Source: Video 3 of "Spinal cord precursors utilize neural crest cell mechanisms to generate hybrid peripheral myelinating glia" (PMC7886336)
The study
The authors use live imaging, mutants, mRNA injection and drugs in zebrafish embryos to study where motor exit point (MEP) glia come from and what controls their development. MEP glia are glia of spinal motor nerve roots.

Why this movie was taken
It is the control for a movie of embryos injected with foxd3 mRNA. The living, anaesthetised embryo carries foxd3:mcherry (magenta; labels MEP glia and neural crest-derived cells) plus nkx2.2a:megfp and nkx2.2a:nls-egfp (green, membrane and nuclear; label the lateral floor plate of the ventral spinal cord and cells derived from it). Cells with both colours are scored as MEP glia; perineurial glia have only green. Left panel, GFP; middle, mCherry; right, merge, where overlap looks white. The arrow marks a cell the authors call a MEP glial cell. Spinning disc confocal, one image every 15 min, stated as 48 to 72 hours post-fertilization (main text says 50 to 72). No clock or scale bar is visible.

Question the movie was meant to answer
In a control embryo, how many double-labelled cells are there, where are they, and what do they do over this period?

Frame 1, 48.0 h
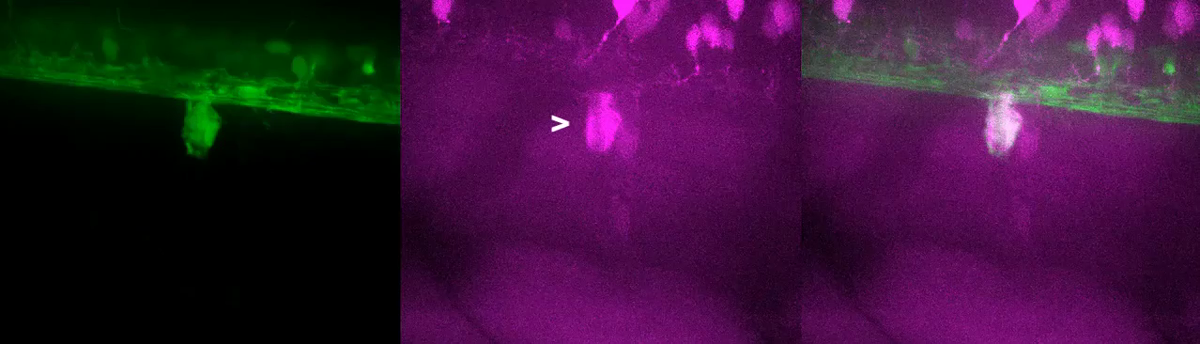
A spinal motor root is the place where motor axons leave the ventral spinal cord for the muscle, crossing from central to peripheral glial territory. In zebrafish, earlier work showed that MEP glia leave the cord through this exit point, divide on the root, myelinate root axons and keep oligodendrocyte progenitors from straying out (PMC4181976). Perineurial glia also leave here and later ensheath the nerve, while neural crest-derived Schwann cells accompany the axons further out. This control sets the normal number and behaviour of MEP glia, against which extra foxd3 can be judged.

At the start, one compact double-labelled body sits just outside the cord, its dorsal end against the ventral edge at the presumed exit point. A shallow dorsoventral groove in its mCherry signal leaves open whether it is one MEP glial cell or two pressed together. Its nkx2.2a-driven GFP fits an origin in the ventral cord, though a single frame cannot show its exit, and lasting GFP need not mean the gene is still active. Its strong foxd3:mcherry supports the MEP glial score. Dimmer mCherry-only cells beside and ventral to it are probably Schwann-lineage cells along the nerve. Within the cord, nkx2.2a-labelled cells and processes form a ventral band, and the bright mCherry cells further dorsally lack obvious GFP. No GFP-only cell is clearly outside the cord, so perineurial glia have not visibly emerged here.

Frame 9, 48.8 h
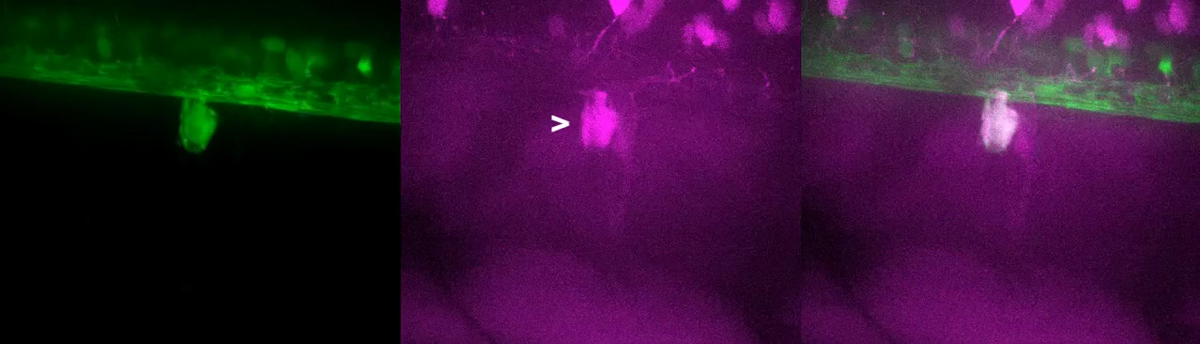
The MEP glia hold their post at the exit point. The double-labelled body stays attached to the ventral edge of the cord by a narrow dorsal neck, and neither divides nor moves down the nerve. Its surface is still active on a small scale: the ragged ventral end draws in slightly and becomes smoother early on, and small irregularities mark its margin by the end. This probably reflects local membrane remodelling as the glia hold onto the root axons, which are unlabelled, though a small change in focus could contribute.

The count remains one compact body, either one cell or two in close contact, and both reporters persist, so its identity score is unchanged. No nkx2.2a-labelled cell visibly leaves the cord, while fine processes rearrange within the ventral band. Beside the body, the faint mCherry-only cells now appear as a thinner strand running ventrally, consistent with Schwann-lineage cells stretching along the nerve, but their weak signal makes this tentative.

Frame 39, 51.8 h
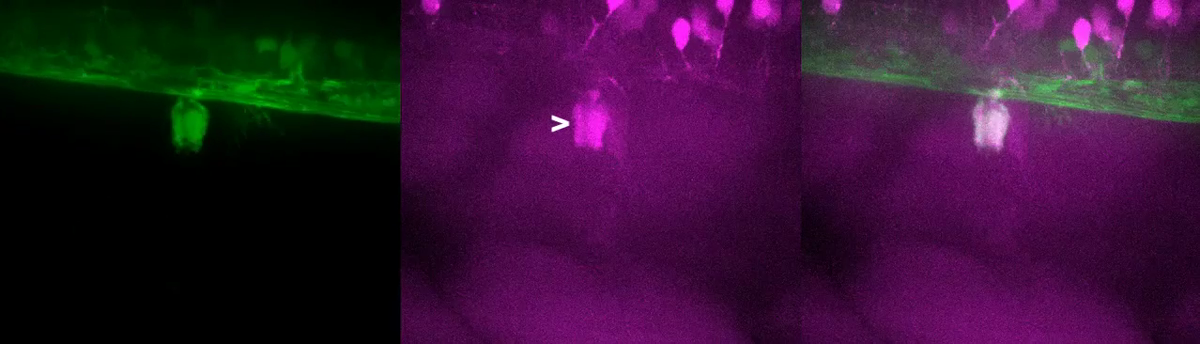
The MEP glia remain anchored at the exit point, and their compact body gradually resolves into two parallel lobes separated by a dorsoventral groove, while the neck narrows below a small double-labelled tip still embedded in the cord edge. The groove shows in both reporters, as expected if two MEP glial cells lie side by side; a fold of one cell around unlabelled axons could look similar. No cell rounds up, so the groove does not mark a division in this interval. The count is one double-labelled cell, possibly two. A thin ventral process is out at 50.6–50.8 h and gone by 50.9 h, suggesting brief probing rather than migration down the nerve.

Beside these cells, fine nkx2.2a-labelled, mCherry-negative processes appear below the cord from about 49.8 h and branch by the end. They may be the first probes of perineurial glia, but no cell body has emerged. Within the cord, bright foxd3:mcherry cells show ventral processes reaching toward the nkx2.2a band, perhaps by growth, though changing focus could also reveal them.

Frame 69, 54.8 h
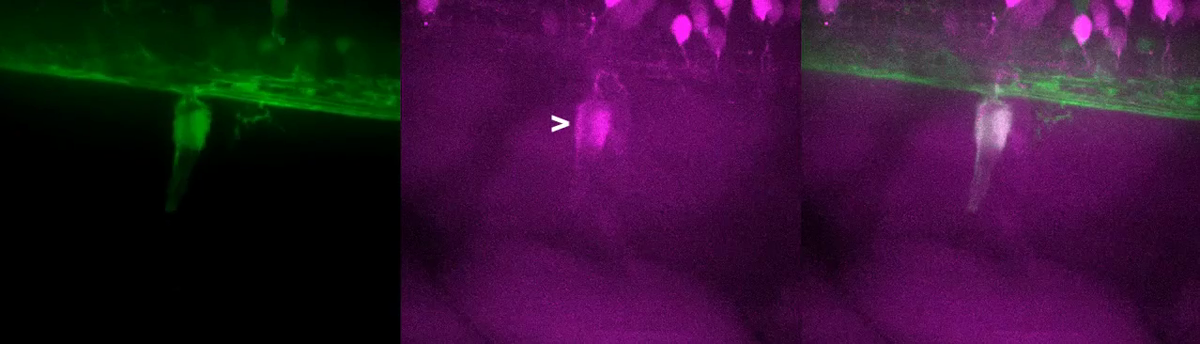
The MEP glia now spread ventrally from their post, probably laying membrane along the motor nerve. A membrane loop at the ventral end at 52.8 h is followed by a tapered, faint sheet at 53.3 h, which lengthens until it slightly exceeds the cell bodies by 54.8 h. Unlike the earlier brief probe, this extension persists. Its faint GFP suggests thin membrane, and the brighter strand along one edge from 54.3 h may be a fold or thickened rim around unlabelled axons. The bodies and neck stay at the exit point, so this is extension rather than migration; myelin itself cannot be judged here.

The groove deepens in both reporters, and one lobe is now clearly richer in mCherry than the other. This favours two adjoining double-labelled cells, although their membranes are not yet resolved; no cell rounds up. Fine mCherry-labelled processes arch from the neck up into the ventral cord and form a loop there, but which cell owns them is unclear. Nearby, the nkx2.2a-only processes remodel into a brighter, branched cluster below the cord, still without a cell body, so perineurial emergence remains only possible.

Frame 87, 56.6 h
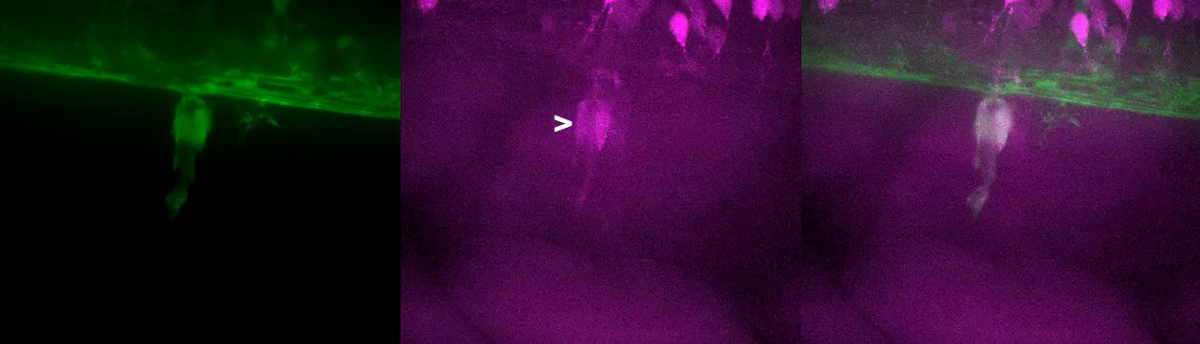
The MEP glia stop lengthening their ventral extension and reshape it instead. Slight growth continues until about 55.4 h, when the tapered end widens; then length plateaus while the tip forms a small loop at 56.0 h and a brighter, club-shaped end by 56.3 h. The middle thins to an uneven stalk. The glia are probably shifting membrane toward their leading end as they adjust their grip on unlabelled axons, although folding or partial withdrawal of the sheet would look similar. Faint mCherry now traces the stalk and supports its belonging to these double-labelled cells. The two lobes stay side by side and anchored at the exit point, with one still richer in mCherry, so the club is best read as part of an extension rather than a migrating cell. The count is at least one, probably two.

The mCherry-labelled loop within the cord above the neck becomes patchier after 56.0 h, although its arch can still be traced and the whole mCherry signal is dimmer at 56.6 h, so it need not have broken down. The nkx2.2a-only processes lengthen, branch and retract within single intervals, ending compact at 56.6 h; this suggests continued probing, without a perineurial cell body emerging.

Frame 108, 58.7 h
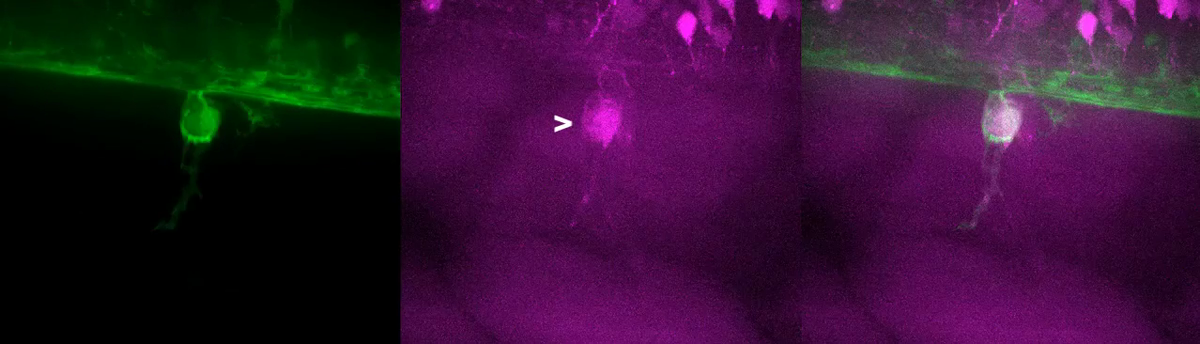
One MEP glial cell abruptly rounds up at the exit point, probably entering mitosis. Until 58.4 h both lobes keep their elongated shape, while the end of the ventral extension forks briefly and then narrows, and its stalk has thinned by 58.4 h. Within the next interval the lobe with less mCherry becomes nearly spherical, with a bright membrane rim densest ventrally and a more even interior. Its mCherry-richer neighbour stays beside it as a smooth, unrounded lobe, so the round cell is a separate cell and the count is now at least two. The old groove was therefore probably their boundary, not a cleavage furrow. Rounding from stress remains possible, because no furrow or daughter is visible yet.

The neck still reaches the cord, and the extension persists as thin, branched strands of slightly greater reach, so the pair has not let go of the presumed nerve, although which cell owns the strands is not resolved.

The mCherry-labelled loop in the cord above the neck can still be traced. The nkx2.2a-only processes keep remodelling without a cell body emerging.

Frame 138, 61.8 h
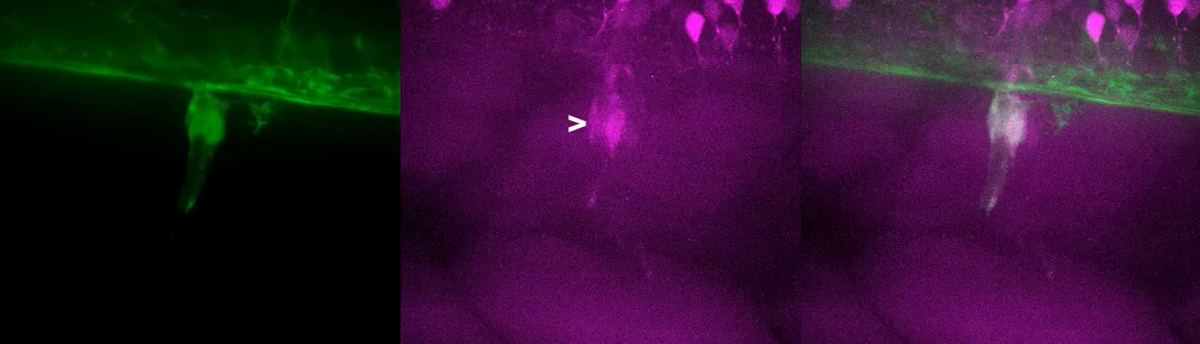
The rounded MEP glial cell divides at the exit point. At 59.0 h it is a sphere crossed by a band low in mCherry, as expected if aligned chromosomes exclude the reporter. By 59.3 h a bright membrane septum divides it into two rimmed compartments stacked along the dorsoventral axis, which is cytokinesis. By 59.6 h the daughters have begun to re-elongate, and a short bright bar remains between them. The dorsal daughter stays as a rounded compartment below the neck, and the ventral one takes up the place of the old lobe. Rounding, division and re-elongation take about an hour, and stress rounding no longer explains them.

The mCherry-richer neighbour keeps its smooth shape throughout, so it is not part of this division. The count therefore rises from at least two to at least three double-labelled cells.

After 59.6 h the ventral extension shortens by roughly a fifth while its strands give way to a broader, smoother sleeve with a bright tip. The MEP glia probably redistribute membrane to wrap the presumed root again, still anchored at the cord. The nkx2.2a-only processes become a compact, branched tuft, without an emerging cell body.

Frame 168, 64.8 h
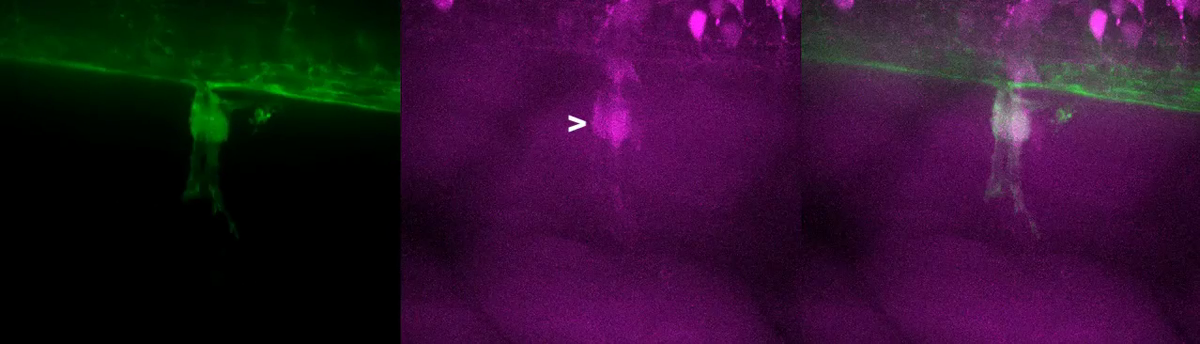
The MEP glia extend along the presumed nerve on two fronts while their bodies stay at the exit point. The ventral sleeve widens by 62.3 h, notches by 62.8 h and then forms two prongs. Their tips keep remodelling, and by 64.8 h one prong sends a thin process well beyond the other. Each prong leads down from a different ventral lobe, so they probably belong to two cells, the recent ventral daughter and its mCherry-rich neighbour, following separate axon bundles or opposite edges of the root. A curved membrane line still sets off the dorsal daughter at about 62.0–63.2 h, so the count stays at at least three. mCherry is very faint in the prongs, as expected for thin processes.

Within the cord, the mCherry-labelled structure in line with the neck gathers into a compact, bright mass at 63.3–64.0 h and then spreads and dims. It adds little GFP above the surrounding band. It may be another foxd3-labelled cell near the exit point, a swelling of a process, or an overlying cell.

The nkx2.2a-labelled tuft rounds into a small ring by 62.4 h, then becomes irregular again, without emerging as a cell body. A faint strand from the dorsal part of the cluster toward it at 63.9–64.8 h raises the possibility that it is a side branch of the MEP glia, weakening my perineurial reading.

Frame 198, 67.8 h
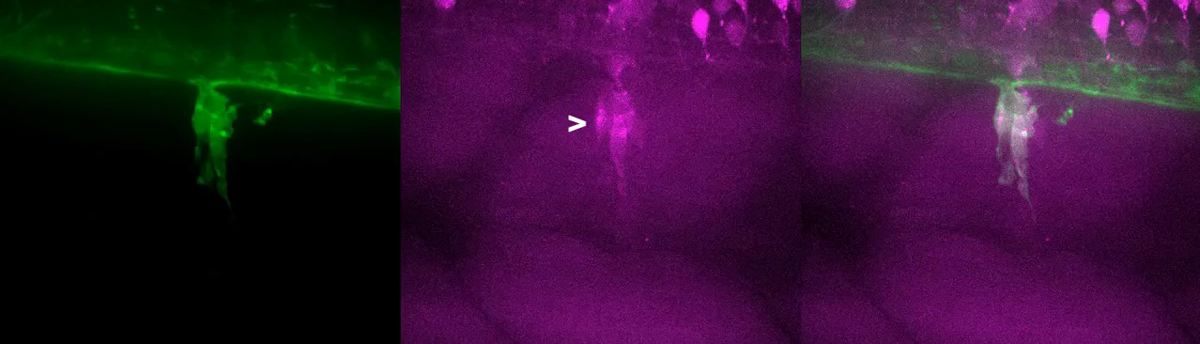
A second MEP glial cell rounds up and divides at the exit point. It is the mCherry-rich neighbour that did not take part in the first division. Until 66.3 h the lobes keep their prongs, and the longer one advances. By 66.6 h this lobe is a distinct, tapered cell running into the long process; at 67.2 h it is a sphere with a bright membrane rim and a band low in mCherry across its middle, as aligned chromosomes would leave. Its long process has shrunk to a short, bulb-tipped stalk, so this cell gives up most of its reach along the presumed root to divide. At 67.5 h a bright straight septum separates two stacked daughters, which shows cytokinesis. By 67.8 h the daughters are irregular again, with a bright spot left at their border, and a thin process reaches ventrally once more.

The two daughters of the first division stay beside it, one rounded below the neck and one with the shorter ventral prong. The count therefore rises to at least four double-labelled cells.

The side strand springs from the dividing cell at 66.6 h, angling toward the cord, and is lost as the cell rounds. The nkx2.2a tuft remains, which weakens my side-branch idea; it could be an isolated fragment.

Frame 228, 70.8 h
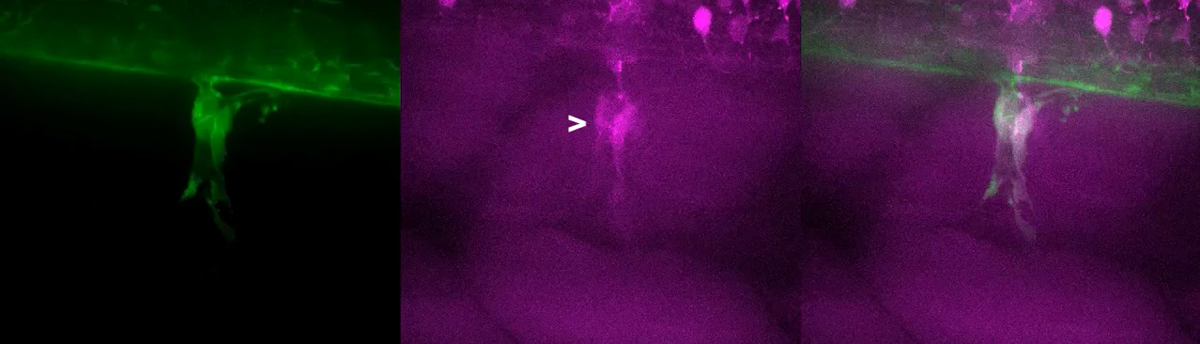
The MEP glia settle back into an elongated, wrapping state after the second division, with every cell body still at the exit point. From 68.3 h bright membrane lines mark the rounded dorsal compartment, and by 70.3–70.8 h they meet in a branched junction that separates it from two ventral lobes. The dorsal compartment and the lobe with the shorter prong fit the daughters of the first division. The mCherry-rich lobe fits the two daughters of the second, now so closely stretched together that their border is no longer clear. Three compartments are thus resolved, and the two divisions put the count at four or more; no cell is seen to leave or die.

The longer ventral process regrows quickly to about 69.3 h, then stops advancing as its end forks and thins. The shorter prong lengthens only after 69.8 h, ending in a bright foot angled away from its neighbour, probably along another part of the presumed root.

A side process regrows from the upper part of the mCherry-rich lobe by 68.3 h and arches up along the ventral cord edge, so it belongs to the MEP glia, probably to the upper daughter. The nkx2.2a tuft shrinks from about 69 h into scattered spots, favouring a degenerating fragment over perineurial emergence.

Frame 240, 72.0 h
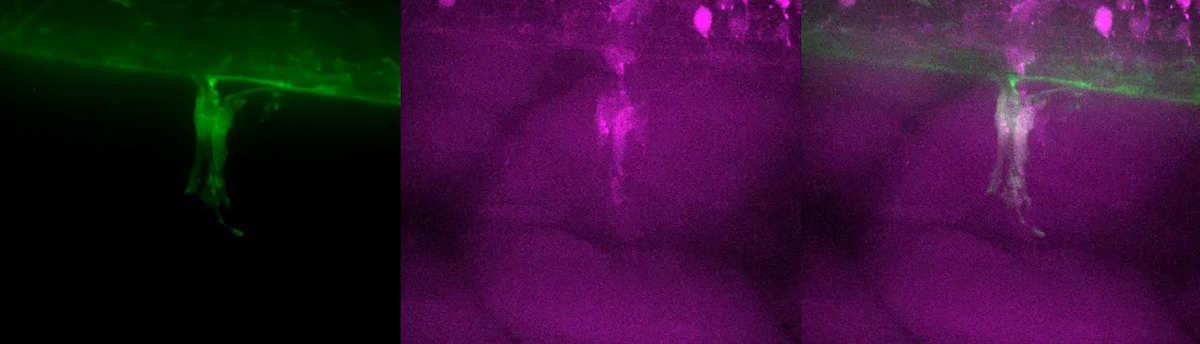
The MEP glia end the movie still anchored at the exit point and remodelling their wrapping, with no further division. The longer process stops gaining reach. Its proximal part fills out into a broader, continuous sleeve, while its distal part narrows after 71.2 h to a thread with a bright bulb. The glia are probably consolidating membrane along the presumed root near their bodies; the bulb could be an exploring tip or the remnant of a partly withdrawn process. The shorter prong keeps its length, but its foot dims and thins.

A bright oblique line crosses the mCherry-rich lobe at 71.2–71.5 h and may be the border between the second pair of daughters. The lines around the dorsal compartment can still be traced at 72.0 h. Three compartments are therefore visible, and the two divisions make four double-labelled cells or more. The side process still arches to the cord edge, and the nkx2.2a spots fade further.

At this control root, a compact body of probably two MEP glial cells thus becomes a cluster of about four, as each cell divides once. No cell body leaves down the nerve, and no GFP-only perineurial cell clearly emerges.

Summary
MEP glia sit where motor axons leave the spinal cord. Earlier work showed that they leave the cord through this exit point, divide, myelinate root axons and block straying oligodendrocyte progenitors (PMC4181976). Here, a compact double-labelled body is already outside the cord at 48.0 h, its neck attached to the cord's ventral edge. Around 50–54 h it resolves into two lobes, probably two cells, and by 54.8 h a thin sheet has spread ventrally, probably along unlabelled root axons. At 58.7 h one cell rounds up beside the other, and at 59.3 h a membrane septum splits it into two stacked daughters. Two ventral prongs form by 64.8 h. The second, mCherry-richer cell withdraws most of its long process, rounds by 67.2 h and is split by a septum at 67.5 h; its process has regrown by about 69 h. In both round cells a band low in mCherry fits aligned chromosomes. By 72.0 h a cluster of about four cells holds two main ventral processes and a side process along the cord. The glia increase in number and build their wrapping by repeated extension and withdrawal, while their bodies stay at the exit point.

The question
The movie largely answers the question for this root. Double-labelled cells stay just outside the cord at the motor exit point (48.0, 54.8 and 72.0 h), extend ventrally and remodel without their bodies leaving down the nerve. The starting body is one or two cells by appearance; two are separate when one rounds at 58.7 h. The division at 59.3 h makes at least three, and the division of the neighbour at 67.5 h makes at least four. Three compartments can be outlined at 70.8–72.0 h, because the last two daughters lie too close together to separate. The rise from two to four is explained by division, without any new cell seen leaving the cord. The founders' exit is not shown. One root in one embryo cannot set a normal number for comparison with foxd3 mRNA.

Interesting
1. Two MEP glial cells divide in turn at the exit point, about eight hours apart by the movie's labels (59.3 and 67.5 h). During the first division the ventral strands stay out, though their owner is not resolved; in the second, the dividing cell withdraws most of its process. I am confident of both divisions. Neighbours may hold the root while one cell divides. Single-cell membrane labelling with a histone reporter, imaged every 2–3 minutes, would test this.

2. An nkx2.2a-labelled, mCherry-negative tuft below the cord branches for hours (54.8 and 58.7 h), becomes compact from 62.4 h and shrinks to spots after about 69 h. It could be a failed perineurial probe or a degenerating fragment. Confidence is low. Sparse membrane labelling would reveal its owner, and macrophage and cell-death reporters would test clearance.

3. An mCherry-labelled, GFP-poor structure lies in line with the neck, apparently within the cord: a thin loop at about 53–62 h, a compact bright mass at 63.3–64.0 h, and a smaller stalked mass to 72.0 h. It could be another foxd3-labelled cell near the exit point, processes of the MEP glia, or an overlying crest-derived cell. Confidence is low. Three-dimensional imaging and photoconversion could tell whether it joins the cluster.

